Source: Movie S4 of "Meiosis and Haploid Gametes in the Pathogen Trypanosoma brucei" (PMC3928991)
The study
The authors infect tsetse flies with trypanosomes carrying fluorescent proteins, dissect the salivary glands, and examine the parasites that spill out, asking which cell types are present there and whether any of them takes part in sexual reproduction.

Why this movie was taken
It is part of the description of the morphology of one salivary gland cell type. It follows a living trypanosome of T. brucei J10 HOP YPFR, from glands dissected 19 days after infection. One field is shown throughout, with imaging modes in succession: phase contrast (cell outline and movement), then Hoechst fluorescence (DNA of the nucleus and of the kinetoplast, the mitochondrial DNA body), and finally YFP::PFR fluorescence (green; a tagged structural protein of the paraflagellar rod, which runs along the flagellum outside its pocket). Changes in background colour and brightness come from switching mode. No clock or scale bar is seen in the first and last frames; frame interval and scale are not stated.

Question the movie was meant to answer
What is the shape of this cell, how many nuclei, kinetoplasts and flagella does it have, and how are they arranged?

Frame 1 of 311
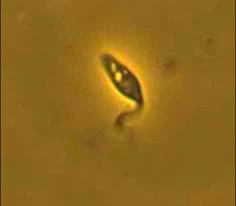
This is a single living trypanosome from the tsetse salivary gland, with a short, plump, spindle-shaped body that is blunt at one end and narrows at the other into a curved, whip-like extension. That extension is probably the anterior flagellum, free of the cell body for much of its length, and its curve fits a bending wave, though one frame cannot show beating.

In trypanosomes generally, a microtubule corset beneath the membrane sets body shape. The flagellum grows from a basal body that is physically tied to the kinetoplast, the DNA of the single mitochondrion, so the kinetoplast marks where the flagellum begins. The paraflagellar rod runs beside the axoneme once it leaves the pocket and supports its beating.

Gland populations include attached epimastigotes, dividing cells, and metacyclics ready for a mammal. This stubby body with its long free flagellum differs from the usual slender epimastigote, which has a flagellum attached along its side; it may be a sexual-stage cell, but shape alone cannot prove that.

The refractile bodies toward the blunt end are perhaps vacuoles or storage granules, and the paler patch nearer the flagellar end may be the nucleus. Hoechst should count and place nuclei and kinetoplasts; YFP::PFR should count flagella and trace their course.

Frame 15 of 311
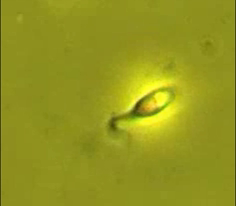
The trypanosome swings its whole body to a new heading while the far end of its anterior extension stays nearly in place, as if that tip were stuck to the glass or to debris. The body had barely shifted before this, then turned by roughly a right angle in a few frames. A flagellum beating against a held tip would push the body around like this, though fluid flow could also do it, and a cut at the mode change may hide part of the turn. The two overlapping outlines midway are one cell caught in two positions, not division or a second cell.

The extension kept almost the same curve before the turn, so it now looks more like a held bend than the travelling wave I suggested earlier.

The body looks shorter and rounder, probably because it has rolled or tilted. A rounded patch toward the flagellar end still fits a nucleus, with bright refractile material behind it, but Hoechst must confirm this.

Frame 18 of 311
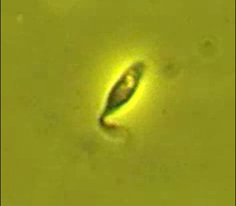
The trypanosome keeps pivoting on its anterior flagellum, and its body swings on by roughly 25 degrees while the far end of the flagellum stays in about the same place. The bend now sits close to the tapered end of the body and is tighter, so the flagellum folds back more sharply. That makes active bending more likely than the fixed curve I favoured in the last note. Trypanosome flagella usually beat from tip to base, and a bend moving toward the body would fit that, but tilt could also shorten the segment between them. A held tip still explains why the beat turns the cell instead of propelling it.

The body looks long and spindle-shaped again, with a compact refractile body behind a greyer region. This supports rolling or tilting as the cause of its brief rounding, since a microtubule corset would not be expected to remodel this fast. The doubled outlines midway are again blended positions of one cell.

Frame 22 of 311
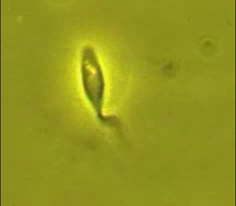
The anterior flagellum opens its sharp bend beside the body, and the trypanosome's body swings through roughly 45 degrees. The turn starts slowly, then most of it comes in a single quick step, as if bending force were released in a stroke. The narrow anterior end barely moves and acts as the hinge, while the outer flagellum uncurls and now extends away in a shallow S with a second, opposite bend. Opposite bends in sequence fit an active beat, though part of the flagellum is faint and may be out of focus.

A plump body meets more drag than a thin flagellum, so in a free cell the flagellum should swing more. The reverse happens here, so some of the flagellum is probably still held, though perhaps not only at its tip as I suggested.

The body stays spindle-shaped, as a stiff microtubule corset would predict. The compact refractile body I described now looks like several granules, their arrangement changing as the cell turns and probably rolls.

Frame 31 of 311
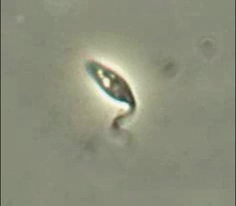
The trypanosome first turns gradually outward on its flagellum and is then shown in a different pose, about 35 degrees from where it started, with its anterior end shifted sideways by about half a body length; it stays almost still afterwards. The two poses dissolve into each other just as the light balance changes, so this is probably a cut rather than one stroke. The new pose, with the flagellum's S-bend and the arrangement of granules, closely matches the cell as it looked before its first big turn. Either the cell returned to the same pose and roll, or this segment was recorded near that moment. The flagellum now bends to the other side next to the body, but because the change falls at the probable cut it adds little evidence for active, dynein-driven beating.

In both poses the flagellum converges on the same dark point beyond the bend, then fades. It is probably held there, or dips out of focus there. The anterior end is therefore not the fixed hinge I proposed last time; the pivot lies farther out along the flagellum.

The body keeps its spindle shape, so turning does not deform it. Several refractile granules now resolve in the posterior half, with a greyer patch ahead that remains a candidate nucleus.

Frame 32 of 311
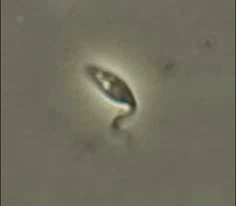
The trypanosome holds its pose over this single frame step. The posterior end may dip by a few degrees while the anterior end and the S-shaped flagellum stay put, but so small a shift could be residual swing, slight rolling or frame blending, so I would not count it as a new stroke.

The flagellum still converges on the same dark point beyond its second bend. This continues to fit an outer segment that is held or dips out of focus there, without telling the two apart. One step is too short to say whether the beat has paused.

The refractile granules keep their arrangement in the posterior half, with the greyer candidate nucleus ahead of them. They look dimmer because the whole field darkens, so this is not a loss of their contents. Phase contrast still cannot count nuclei, kinetoplasts or flagella.

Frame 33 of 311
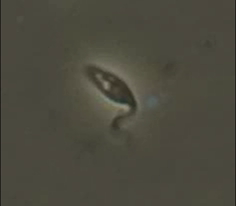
The first Hoechst-stained DNA appears as a single soft round spot, but it lies just outside the trypanosome's anterior end, where phase contrast shows no cell body. The phase image is fading into the Hoechst recording, so the two probably catch the same cell at different moments, after it had pivoted again. The spot should not be read as DNA released from the cell, and DNA in debris or another parasite is still possible.

The spot is about a sixth of the body's length across, which suits a nucleus better than a kinetoplast, usually a much smaller, compact dot. No kinetoplast is resolved yet, but the signal is too faint to count either structure, and the spot cannot test whether the greyer patch in the body is the nucleus.

The body, granules and S-shaped flagellum hold their pose. Because the image is dissolving, this does not show that the beat has stopped.

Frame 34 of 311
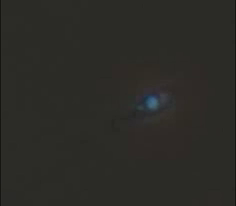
The trypanosome now shows one clear Hoechst-stained nucleus, a bright round spot in the same place as the faint spot of the last frame. A much smaller, dimmer spot lies beside it, on the side facing the point where the flagellum converged, and is probably the kinetoplast. A hazy patch on the opposite side could be the granule-bearing posterior, scattering light or faintly fluorescing.

A dim spindle-shaped shadow seems to surround these spots, so the DNA very likely sits inside this cell after it pivoted. That weakens the debris or second-parasite alternative I left open. The new position reflects a change of recording, not a swing within one frame.

If the smaller spot holds up, the kinetoplast lies anterior to the nucleus, as in epimastigotes; in trypomastigotes, including metacyclics, it lies posterior. One nucleus and one kinetoplast would argue against a late dividing cell, but the image is still fading in, so a second faint kinetoplast cannot be excluded.

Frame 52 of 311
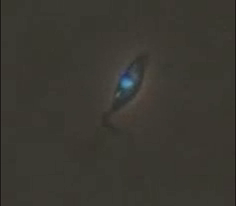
The trypanosome carries one nucleus near mid-body, with a small, slightly elongated spot between it and the flagellar end that is probably the kinetoplast. The body outline is now visible around both, which rules out the debris or second-parasite reading. The small spot keeps this anterior position as the cell turns, supporting an epimastigote-like arrangement, though its whitish glint leaves a refractile granule possible. Other bright specks appear beside the nucleus and then fade or merge with it. They are probably granules rolling through focus, but an extra kinetoplast is not strictly excluded.

The flagellum is still driving the body. It swings the cell quickly by roughly 70 degrees, straightens, then bends sharply again near the anterior end as the body swings partway back. The outer bend stays near one place, strengthening the case for a held segment. The brief double nucleus during the first swing is one nucleus caught in two blended positions, not division.

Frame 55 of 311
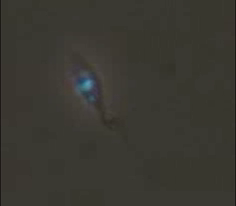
The trypanosome is next seen with its body swung roughly 55 degrees to the other side of the sharp bend just beyond its anterior end. The cell first turns slightly and blurs, then most of the change comes in one step; the two nuclei seen midway are one cell in two blended positions. The whole field brightens briefly during this step, so a cut may exaggerate its speed. The bend stays almost where it was and the flagellum beyond it still leads away in much the same direction, so the angle opens at the bend itself. That fits dynein-driven bending against a held outer segment, though the flagellum there is faint.

After the turn, the small spot anterior to the nucleus is still present at a similar spacing, about a fifth of the body length. An object that keeps its place along the body is what a kinetoplast, fixed to the base of the flagellum, should be. The spot looks Hoechst-like here, but one so small is too blurred for its colour to separate DNA from a granule. One nucleus and one probable kinetoplast, in epimastigote-like order, remain the best count; a faint haze posterior to the nucleus is unresolved.

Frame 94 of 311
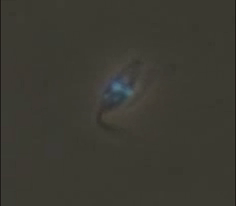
The trypanosome rocks out and back through upright twice, then makes its widest swing so far. The flagellum nearly straightens between strokes, then folds sharply just beyond the anterior end, carrying the body through roughly 100 degrees before it swings back by about 25 degrees as the bend rounds out. The bend stays near one place throughout, which supports repeated dynein-driven bending against a held or hindered outer segment; reversals like these are harder to explain by steady fluid flow.

The sharpest view comes when the cell briefly settles near the far end of the swing. It shows one round nucleus near mid-body, one small spot anterior to it, and pale bodies posterior to it without clear Hoechst colour. The posterior haze I left unresolved is therefore probably light-scattering granules, not DNA.

A second small bright spot appears level with the nucleus and to one side of it in several clear poses during the earlier rocking, then is hidden when the cell settles, as if it had rolled over or under the nucleus. It could be a second kinetoplast or a granule. The anterior spot keeps its place, as a kinetoplast should, but both small spots look whitish at times.

The paired large nuclear spots now, as during the earlier turns, are probably one nucleus in blended positions.

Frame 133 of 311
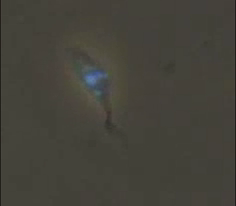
The flagellum reverses its bending again, carrying the trypanosome's body through roughly 95 degrees and then rocking it back and forth through about 45 degrees: nearly to upright, out again, and partway back. The first part of the big swing is gradual and the last part quick. As the body turns, the sharp bend just beyond its anterior end opens into a shallow S, and the outer segment now points in a new direction. That segment is therefore hindered or flexibly held rather than rigidly fixed. Repeated reversals still favour dynein-driven beating over flow.

The nucleus stays single near mid-body, and the probable kinetoplast keeps its place anterior to it, about a quarter of a body length away, through every clear pose. The second small spot also returns in one clear pose after another, always level with the nucleus and to one side. A lasting body, rather than unrelated specks drifting through focus, would do this. It is as bright as the nucleus and glints white, which suggests at least some light scattering by a granule, but the anterior spot sometimes glints too, so a second kinetoplast is not excluded. The nucleus's present wedge shape probably reflects overlap with that spot or motion blur, not division.

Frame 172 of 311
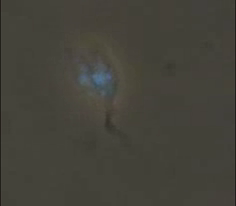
The flagellum keeps rocking the trypanosome back and forth rather than carrying it anywhere. The body swings out sideways four times, to about 30-55 degrees from upright, and after each swing returns to nearly upright or slightly past it, at almost even spacing. So regular a cycle is what repeated strokes of a beating axoneme would give and what drift or steady flow would not. The strong flagellar bend stays near one place while the segment on the body side changes angle, which still favours dynein-driven beating against a hindered outer flagellum.

The two Hoechst spots now lie side by side in a blurred, widened body. They are probably one nucleus in two blended positions, as a doubled outline with a doubled nucleus appeared during earlier swings.

Blending does not explain everything, however: a paler spot also lies beside the nucleus within a single, clear outline in several poses. It could be a kinetoplast or a granule. Another sharp pose shows several specks around the nucleus, so granules contribute. One nucleus remains the best count, but the kinetoplast number is unsettled.

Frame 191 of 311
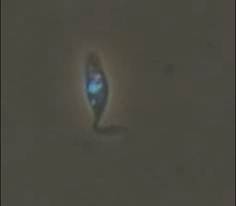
The flagellum swings the trypanosome out by roughly 45 degrees and then draws it back to nearly upright. The return is quick at first and then slow, while the flagellum folds into a sharp bend just beyond the anterior end. The cell again rocks without travelling, as expected from active bending against a hindered outer flagellum.

As the cell slows, its spindle-shaped body comes into focus with one nucleus near mid-body, so the paired spots of the last note were very likely one nucleus caught in two positions. A whitish body separates from the nucleus in one pose and then overlaps it again, giving the same wedge shape seen earlier. Its glint suits a refractile granule like the pale bodies just posterior, but a small kinetoplast over the bright phase image could look whitish too, so the second kinetoplast stays open. The small anterior spot keeps its place about a fifth of a body length from the nucleus, near one edge. It remains the best kinetoplast candidate, in epimastigote-like order, although it also glints whitish here; its fixed position is the stronger argument.

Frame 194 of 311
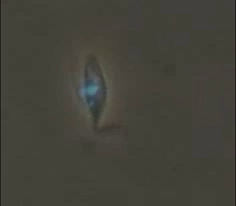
The trypanosome nearly holds its pose, with the flagellum still folded sharply just beyond the anterior end and the body easing only a few degrees closer to upright. The outer flagellum tilts slightly, too little to count as a new stroke, and so short a pause does not show that beating has stopped.

The small anterior spot keeps its place but loses its whitish glint, and the pale body just posterior to the nucleus fades by a similar amount, while the nucleus stays nearly as bright. The whole field brightens briefly at the same time, so a slight roll, loss of focus or the change of illumination could dim both small bodies. Their shared fading does not help tell kinetoplast from granule, and the anterior spot's identification still rests on its steady position.

A second Hoechst-like spot appears abruptly beside the nucleus, straddling and partly outside the sharp body outline. It is probably the same nucleus blended in from another moment, perhaps the start of the next swing. A nucleus dividing or DNA leaving the cell would not be expected in one frame step, so the best count stays one nucleus and one probable kinetoplast.

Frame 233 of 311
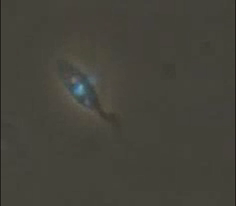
The flagellum keeps beating and rocks the trypanosome through several reversals. The body swings out by roughly 25 degrees and returns to nearly upright, swings out again and crosses to the other side by about 15 degrees, repeats this with a slightly smaller crossing, then sweeps out once more by some 45 degrees. The anterior flagellum alternates between a sharp fold, an S with two opposite bends and, now, a nearly straight line with the body. Bending that keeps reversing without carrying the cell away supports dynein-driven beating against a hindered outer segment. Only one flagellum is visible, but YFP::PFR must confirm that count.

The second nuclear spot in the last note disappears in the next clear pose. Another faint spot now lies outside the body after a doubled outline, so both are probably blended images of one nucleus. The brief shortening and blur mid-swing suggest tilting out of focus, not a change of shape.

The anterior spot keeps its place but is pinkish-white again, much like the granule posterior to the nucleus. It remains only the probable kinetoplast, on position rather than colour.

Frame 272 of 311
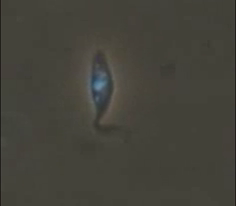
The flagellum keeps alternating between two bent states, swinging the trypanosome about 70 degrees to one side, a similar distance back, then just past upright, where the body settles with only small shifts. The fold just beyond the anterior end opens as the body swings away, then re-forms in almost the same place. A held or hindered outer segment explains why active dynein-driven bending rocks the cell rather than propelling it. The quieter stretch could be a pause or weaker beating.

The faint spot outside the body is gone, as expected of a blended image. The small spot beside the nucleus, however, separates clearly within one sharp outline, then merges with it as an oblique extension. It looks Hoechst-like here, but it sits in the glow of the nucleus, so its tint does not settle whether it is a second kinetoplast or a granule. The anterior spot keeps its place, still the best kinetoplast candidate. One nucleus remains the best count, with one or perhaps two kinetoplasts.

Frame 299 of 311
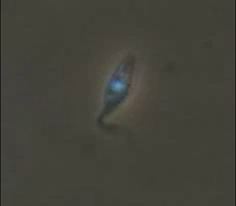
The flagellum makes another pair of opposite strokes and swings the trypanosome without carrying it away. As the flagellum opens from its fold into a shallow curve, the body tips gradually to about 50 degrees on one side. The flagellum then folds again and the body crosses upright quickly to about 25 degrees on the other side, where it nearly stops. This fits the same dynein-driven bending against a hindered outer segment, with a slower outward and a faster return phase.

The nucleus becomes one compact spot again, so its oblique extension was probably overlap with a neighbouring body as the cell rolled. That neighbour flashes white with coloured fringes beside the nucleus mid-swing, then is lost. Such a glint suits a refractile granule, but the anterior spot has glinted white too, so a second kinetoplast is still not excluded.

The anterior spot shows in several poses but is now only a haze, probably rolled out of focus. One nucleus and one probable kinetoplast remain the best count. No YFP::PFR signal has appeared yet, so the flagellum count still rests on the single visible outline.

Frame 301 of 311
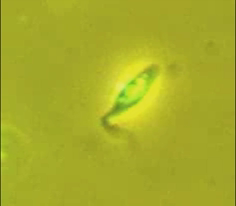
The trypanosome appears again under bright transmitted light, with its single visible flagellum still folded just beyond the anterior end and its body about 20 degrees farther round. The two poses dissolve into each other at the mode change, so this may be a jump in time rather than a quick stroke.

YFP::PFR is not being reported yet: the flagellum stays dark from the fold outward, as in phase contrast, and the field has nearly the tint and brightness of the earlier yellow-tinted phase frames. The greenish body is therefore mostly tinted transmitted light; a paraflagellar rod should give a line along the flagellum. The flagellum count still awaits a clear rod signal.

A pale patch beside the body edge is the nucleus lingering from the previous pose. Within the body, the pale oval at mid-body lies where the nucleus should be but is larger, so it may include neighbouring granules. A paler body also lies where I placed the probable kinetoplast, so a granule may sit there too. The fading Hoechst signal reflects the change of mode, not loss of DNA.

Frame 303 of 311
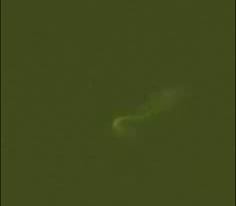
The trypanosome's flagellum now shows its first YFP::PFR signal as transmitted light falls away: one faint line leaves the anterior part of the body and follows the sharp bend just beyond it. A paraflagellar rod lies beside the axoneme, so this confirms that the bent extension is a true flagellum with an assembled rod. The line fades past the bend, where the outer segment is probably out of focus or still too dim.

Within the body the line seems to run along one side before leaving, without reaching the posterior. An exit anterior to the nucleus would fit the probable kinetoplast there, but its start is too faint to place. The body is now only a weak haze.

The body lies about 20 degrees farther round, but the mode change prevents reading this as a stroke. One flagellum is the best count, though a short new one lacking a rod would be invisible.

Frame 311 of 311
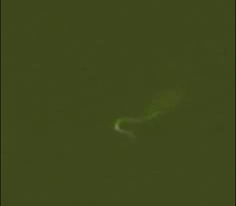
The flagellum makes one more stroke and return. Its fold opens and the trypanosome's body rises by about 30 degrees, with most of the turn between two blurred poses, then comes back close to its starting heading. The bend stays near one place while the segment beyond it tilts, as expected of dynein-driven beating against a loosely hindered outer flagellum.

YFP::PFR now traces one paraflagellar rod from the side of the anterior body, around the bend and a short way beyond, so the outer flagellum does carry a rod. The forked rod on the return is one flagellum in two blended positions, not a second one. The faint far end could be the tip or lie out of focus. The rod appears only outside the pocket, so its anterior start fits the probable kinetoplast ahead of the nucleus, although the two were not imaged together.

The best count is one nucleus, one probable kinetoplast and one flagellum, with a second kinetoplast or a rodless new flagellum not excluded. In other work, about half of T. brucei gametes carry an extra kinetoplast with no visible flagellum of its own (PMC8113336), so one rod cannot rule out two kinetoplasts. The short body and long free flagellum suit a promastigote-like form, possibly a gamete, but nothing here measures ploidy or mating.

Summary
A single trypanosome rocks in place, driven by its one visible flagellum. Times are frame numbers because the frame interval is not given. In phase contrast (frames 1–32), the cell has a short, plump, spindle-shaped body with refractile granules in its posterior half and a bent flagellum leaving its anterior end. The cell reorients quickly but does not travel. Dynein-driven bending against a hindered outer flagellum probably explains this. Exact speeds are unreliable: poses are blended, and some jumps coincide with changes of illumination (frames 27, 53–55, 300–303).

From frames 33–34, Hoechst shows one nucleus near mid-body and a smaller anterior spot, probably the kinetoplast. Through about frame 299, the flagellum repeatedly folds and opens, swinging the body by up to roughly 100 degrees (frames 70–85) and through four nearly even cycles between 133 and 172. The spindle shape largely holds, as expected of a stiff microtubule corset, and brief shortening or blur fits rolling and tilting.

From frame 303, YFP::PFR reveals the rod, and by frame 311 it runs from the side of the anterior body around the bend. The cell shows no visible division or fusion.

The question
The movie answers this partly. The cell is pear- to spindle-shaped, with a long free anterior flagellum (frames 1, 32). It has one nucleus (clear at 88 and 191); paired nuclei elsewhere are probably blended poses. One flagellum with an assembled rod is visible (303–311), although a rodless new flagellum would be missed.

The kinetoplast count is unsettled: one or two. One probable kinetoplast lies anterior to the nucleus, at a steady distance of nearly a quarter of a body length in clear poses (34, 88, 116, 191), and no refractile granule is obvious there in the early phase frames. A second small spot recurs level with the nucleus and to one side (63, 107, 116, 257) and could be another kinetoplast or a granule; both spots are too small for their colour to decide. Gametes described in other work have one nucleus, one flagellum and either one or two kinetoplasts, about half carrying the extra one without a visible flagellum (PMC8113336). Either count therefore fits. The arrangement is promastigote-like and compatible with a gamete, but the movie shows neither ploidy nor mating.

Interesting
1. The outer flagellum seems hindered while the body swings (frames 18–311). In another movie of the study, a similar pear-shaped cell does the reverse: its flagellum lashes while its body hardly turns. The hindered segment here may be adhesive, which could help cells make contact, since gametes intertwine their long flagella when mixed (PMC3936861), or it may simply be caught on glass or debris. I am moderately sure of the hindrance, but adhesion is a guess. High-speed imaging of many cells on non-stick surfaces and beside possible partners would test this.

2. The rod appears only along the anterior body before running free for at least roughly two thirds of a body length (frame 311). The flagellar attachment zone may therefore be short, perhaps because the cell was remodelled at its formation. I am moderately sure, since dim signal could hide the rod's start and its far end. Labelling the attachment zone, basal body and rod in fixed cells would test this.

3. Refractile granules cluster in the posterior half (frames 1–32). They may be acidocalcisomes, lipid stores or vacuoles, or a sign of stress after dissection. I am fairly sure of their position but not their identity. Acidic-compartment and neutral-lipid dyes, compared across gland cell types and times after dissection, would help.

